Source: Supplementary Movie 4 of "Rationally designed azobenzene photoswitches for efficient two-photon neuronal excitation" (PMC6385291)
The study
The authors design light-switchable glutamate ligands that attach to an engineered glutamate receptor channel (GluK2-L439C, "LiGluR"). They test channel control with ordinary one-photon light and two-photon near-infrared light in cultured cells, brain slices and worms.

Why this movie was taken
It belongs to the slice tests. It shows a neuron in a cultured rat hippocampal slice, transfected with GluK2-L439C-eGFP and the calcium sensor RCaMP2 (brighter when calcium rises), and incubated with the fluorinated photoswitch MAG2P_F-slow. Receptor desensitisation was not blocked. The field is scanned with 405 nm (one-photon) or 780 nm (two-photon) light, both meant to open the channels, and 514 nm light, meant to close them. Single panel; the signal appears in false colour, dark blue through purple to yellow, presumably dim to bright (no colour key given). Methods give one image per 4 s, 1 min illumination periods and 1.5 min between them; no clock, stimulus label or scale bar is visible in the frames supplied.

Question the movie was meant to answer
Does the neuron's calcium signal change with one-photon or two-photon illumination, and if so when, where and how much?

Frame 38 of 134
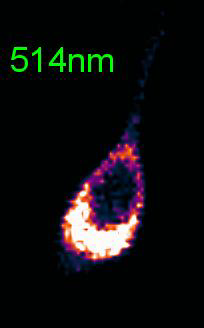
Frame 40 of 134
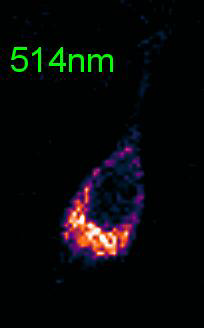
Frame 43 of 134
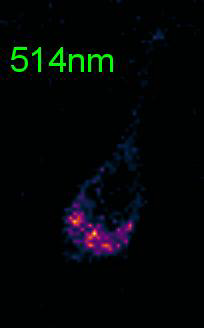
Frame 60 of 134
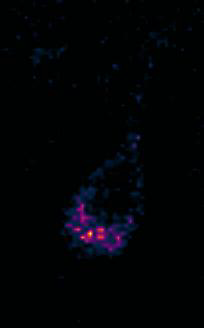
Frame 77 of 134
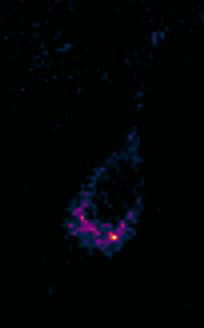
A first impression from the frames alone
Both responses end themselves before the closing light, and the two-photon response ends much sooner. Seen: frame 38, the first 514 nm image, already shows a much weakened dendrite and rim, and notes place the start of this loss in the last 405 nm images. Under 780 nm the signal falls through frames 95 and 96 with the 780 nm label still on. The strong phase lasts about 44 s in the first case and about 12 s in the second if images are 4 s apart. Inference: desensitisation, depletion of responsive receptors, calcium-channel inactivation, potassium currents, or back-switching by the imaging light could limit it. It means the fall of calcium here cannot be credited to 514 nm. Fixed order leaves wavelength and history mixed.

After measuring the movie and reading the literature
Calcium falls before the closing light arrives
In one rat neuron carrying a light-opened channel, the calcium rise has begun to fade under violet light, and is about 95% gone under infrared light, before the green "off" light is labelled on, so green light did not end the infrared response; the authors' own figure already plots this curve.

What could not be tested comes first: no trial here omits green light, reverses the order, blocks synapses or records voltage. The timing can be judged, the cause cannot.

One slice neuron carries a glutamate channel with a light-switched ligand. Violet or infrared light should open it, green should shut it. If green ends the response, calcium should stay up until green arrives.

It does not. The soma clips to white, so I measured pixels that never saturate. Under violet, calcium holds for about 35 s, then drops 6.5 plateau standard deviations by the last violet image, when the rim keeps 53% of its peak, the nucleus 56% and the dendrite 21%. Under infrared the full rise lasts three images and 5% is left in the rim in the last infrared image. Time above half-peak is 44 s and 12 s. So both responses (2 of 2, one cell) start to fall before green, but only the infrared one (1 of 2) is over. Green may still have helped finish the violet response: rim and nucleus decay faster after it begins, the dendrite does not.

A second slice neuron, with the older switch, falls to 8% of its peak before green; it does not answer infrared, so the infrared result has no replicate. In HEK cells with desensitisation blocked, 114 of 119 region-responses keep at least half their peak through the opening light and 5, all in Movie 1, do not. That fits desensitisation, but those cells also lack neuronal excitability.

Two causes remain close. A self-limiting neuronal or network discharge (about 40%) would explain the 16-36 s lag, the aborted rise at frame 90 and small transients without opening light, in low magnesium. Receptor desensitisation (about 35%) is the authors' proposal; it is rapid, which fits a long plateau poorly unless receptors are recruited gradually. Neither is shown.

Little is new. Figure 6c plots what appears to be this cell, and the mean in 6e shows the same order, though this cell probably weighs heavily in it. The MAG mean in 6d has only partly fallen by green. The Discussion names closing by desensitisation. Left over is a mismatch with the Results sentence that green light "completely inhibited" all responses, demonstrating a long-lived switch: for this infrared response that inference does not hold. The paper's separate photochemical lifetimes are untouched.

Other limits: labels placed by the authors, fixed order, an approximate colour inversion, and unexplained display steps at frames 23, 40 and 83.

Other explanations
1. Receptor desensitisation as main limiter (about 35%; the authors' reading). For: desensitisation was left intact in slices and the Discussion proposes "closing by desensitization"; with it blocked in HEK cells, 114 of 119 region-responses keep at least half their peak to the end of opening light. Against: 5 of 38 in Movie 1 fall below half anyway, HEK cells also lack neuronal excitability, and rapid desensitisation does not predict the long lag and plateau unless slow raster conversion recruits receptors gradually (untested).
2. History: run-down or residual desensitisation from the first exposure makes the 780 response shorter (about 10% as the main cause of the duration difference; inseparable from wavelength, fixed order). Against: the second peak is not smaller.
3. Back-switching by 780 nm or imaging light (about 5%). Against: HEK signals mostly hold or rise under 780 nm. Imaging wavelength is given inconsistently (561 nm Methods, 488 nm SI).
4. Label error (about 8% for 405 nm, about 2% for 780 nm). A two-frame late label would align the 405 fall with 514 nm; the background marker at frame 40 points the other way but is not a reliable light marker. The 780 fall would need a label error of at least three frames.
5. Bleaching, focus or clipping (<2%): three unsaturated compartments agree.

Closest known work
PMC6385291 (source, opened): plots the same trace and names desensitisation as the closing process; left over: it does not say the fall precedes 514 nm, compare durations, or reconcile this with crediting 514 nm.
PMC4735401 (opened, passages; nearest outside paper): strong-light activation of LiGluR gives fast, pronounced desensitisation. Same receptor; differs in switch, light and readout (no two-photon slice calcium course in the passages read).
PMC3604637 (opened, passages): LiGluR calcium entry with desensitisation blocked by concanavalin A, and inactivating voltage-gated calcium currents; differs in non-desensitising receptors.
PMC5321418 (opened, passages): organotypic hippocampal cultures develop seizures (ictal events lasting >10 s), by its introduction after about two weeks, later than much of the 8-15 day range here; no light-gated receptor.
PMC4041372 (tried, not in open collection): known only from its title in a reference list.

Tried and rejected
Whole-cell brightness as main measure: clips, hides early loss. Background speckle as laser marker: returns at 40 and never after 83. Decay-rate change at 514 nm: compartments disagree (slower before 514 nm in rim and nucleus, faster in dendrite), so not used as proof either way. First HEK test: chose regions bright late in the pulse, biased towards sustained signals; replaced by a check, which finds 5 of 119 below half. HEK cells as a clean desensitisation control: no neuronal excitability. Worm movies: brightness steps with light. "780 nm inherently gives shorter responses": not testable here, one cell and fixed order. Fig. 6e as independent replication: probably includes this cell.

